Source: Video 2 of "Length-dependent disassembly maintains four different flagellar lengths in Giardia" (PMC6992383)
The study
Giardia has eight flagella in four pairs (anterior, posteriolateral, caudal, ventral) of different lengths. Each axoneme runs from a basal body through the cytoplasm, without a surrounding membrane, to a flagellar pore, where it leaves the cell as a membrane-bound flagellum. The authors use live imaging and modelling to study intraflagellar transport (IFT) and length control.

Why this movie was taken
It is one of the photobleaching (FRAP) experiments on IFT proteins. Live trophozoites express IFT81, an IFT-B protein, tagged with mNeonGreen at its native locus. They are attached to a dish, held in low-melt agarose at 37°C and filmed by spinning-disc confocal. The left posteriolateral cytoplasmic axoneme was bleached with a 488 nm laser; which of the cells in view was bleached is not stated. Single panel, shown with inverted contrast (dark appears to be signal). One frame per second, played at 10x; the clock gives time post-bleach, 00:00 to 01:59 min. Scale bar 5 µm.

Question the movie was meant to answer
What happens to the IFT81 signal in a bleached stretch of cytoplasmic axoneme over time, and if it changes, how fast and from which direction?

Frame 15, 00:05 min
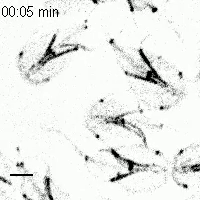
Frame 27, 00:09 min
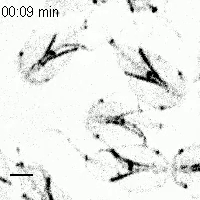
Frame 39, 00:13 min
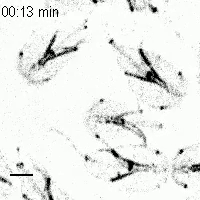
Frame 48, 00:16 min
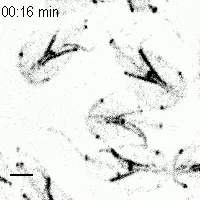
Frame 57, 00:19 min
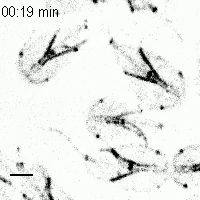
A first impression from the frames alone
IFT81 returns at the pore while the stretch just inside stays dim and the cut edge of the dense pool stays sharp. Seen: after the bleach, a faint spot returns at the pore within about five seconds and levels near a quarter. The axoneme just inside stays dim, and the border of the intact dense pool neither advances nor visibly blurs over two minutes. Established: diffusion along the axoneme, or a continuous stream of trains as dense as the resting pool, would soften such an edge. Inference: most IFT81 on the unsheathed axoneme may be held locally, with a sparser mobile fraction passing over it or reaching the pore from cytosol or flagellum. This sits awkwardly with the companion file described in the notes, where a bleached cytoplasmic stretch refilled to about 45%, so exchange may fall toward the pore or vary between axonemes.

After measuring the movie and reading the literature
A bleached flagellar pore refills; neighbouring axoneme probably lags
After a laser bleached the point where one Giardia flagellum leaves the cell, about a quarter of a transport protein returned there, the stretch just inside probably regained less and the cut edge did not move, but this is one arm of one cell at the resolution limit, and the second bleached arm available behaved differently.

The observation is partly there, on one arm of one cell, and the experiment is not the one the caption names. The first image precedes the bleach; from frame 3 the upper-left posteriolateral pore and the lower-right cell's anterior pore are gone. That is the caption of Video 1. The other file shows a mid-arm gap, and Figure 3A and 3B show the same two cells labelled the other way, so videos or captions look swapped.

Two results go against a broad reading. The static edge appears in 1 of 2 bleached arms: mid-arm, the edge moved about 0.5 um, widened, and the gap regained about 42%. And a fit gives a mobile fraction of 0.32 (0.12-0.49) here but 0.74 (0.62-0.92) there. The reader's tension between the movies is therefore real, and I withdraw my earlier view that it dissolves. Site and cell differ together, so position cannot be separated from cell variation.

What is seen on the main arm: both bleached pores refill, 2 of 2, the posteriolateral to 0.32 at most and 0.21 at the end, the anterior more slowly to about 0.45. The posteriolateral pore takes 10-20 s to reach a quarter, not five. Its unbleached partner brightened up to 37%, so its height is uncertain. The stretch inside is two to three pixels wide. With blur fitted it regains 10% (0-26) against 25% (21-29) at the pore, with P 0.97 early and 0.93 late: probable, not secure. The edge stays at 3.55 um and as sharp as blur allows. A shoulder behind it fades, but equally on the unbleached arm.

What follows is limited. A fully mobile pool at the paper's rate would overfill the stretch 1.7-fold (1.5-2.05), so most IFT81 there did not exchange in two minutes. But a mobile minority leaves an edge just as sharp, so the sharp edge does not exclude diffusion. Binding in place, and cytosol or returning trains as the pore's source, are untested.

The paper already reports faster pore than axoneme turnover, incomplete recovery at both sites, a bleached axonemal region that does not shift, and a pore not fed by axonemal diffusion alone. It does not, where I looked, analyse the edge or discuss an unrecovered IFT81 fraction. Chlamydomonas pools are also fed from cell body and returning trains. What is left as new is one edge profile and one within-arm comparison. Equal bleaches at several positions in many cells, or photoconversion beside the edge, would decide it. I score it low.

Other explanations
1. Blur plus a pore that was brighter anyway, so equal fractional recovery looks like a spot and a gap. For: 2-3 px gap, pore 172 vs stretch 143 before, overlapping intervals. Against: P(pore > stretch) 0.93-0.97. 25%.
2. Cell or laser-dose variation explains why this arm differs from the mid-arm bleach. For: one cell each; the paper's mean pore curve read by eye is about 0.65 at 120 s against 0.2-0.3 here. 55% as the reason for the difference.
3. Exchange falls toward the pore. For: mobile fraction 0.32 here, 0.74 mid-arm, intervals disjoint. Against: confounded with cell, and the mid-arm gap is fed from two sides; the mean pore curve in Fig. 3C recovers MORE than the axoneme. 15%.
4. Fully mobile 1D diffusion. Main arm rmse 21.6, worse than no change 11.0; best partial model 8.5. Excluded on this arm under 5%. On the mid-arm it beats no change (17.95 vs 24.79; best partial 12.74).
5. Focus or drift. Drift under 0.35 px, but the same cell's control pore rose up to 37% and the other cell's fell up to 17%, so brightness is not steady. Cannot move the edge, can distort pore height and late sag. 10% for the main effect.

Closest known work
PMC6992383 (source, opened; nearest): same cell, same pore recovery, same conclusion that the pore is not fed by the axoneme alone. Differs: population averages. Left as new: only an edge profile and a within-arm comparison, n = 1, plus the apparent video swap.
PMC5451262 (opened, passages): Chlamydomonas basal-body IFT pool recovers in 3-10 s, usually over 60%, from cell body and, for IFT-B, returning trains. Same: two sources for an injection pool. Differs: no long exposed axoneme, fuller and faster recovery.
PMC11970479 (opened, passages): C. elegans IFT-B arrives by directed transport; some molecules dock and stay static at the base. Same: static beside mobile. Differs: organism, method, no exposed axoneme.
Seven searches found no other Giardia IFT FRAP study.

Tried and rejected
Erf-plus-spot fit that suggested the edge broadened (sigma 0.49 to about 1.15 um): driven by a shoulder that also fades on the control arm. First scale 0.042 um/px: wrong, corrected in checks. Straight line in the mid-arm movie: missed the curved arm, replaced by a ridge path. Exchange-only model: 10.4 vs 11.0 for no change on the main arm, but on the mid-arm 13.06, nearly as good as diffusion 12.74, so diffusion is not singled out there. Persistence of intensity pattern, first versus last 30 s: r 0.92 (this arm), 0.87 and 0.82 (control arms) but 0.25 (short segment, mid-arm movie); geometry could cause it, so not used as evidence. Earlier statement that control pores are steady: wrong. A check failed partway.

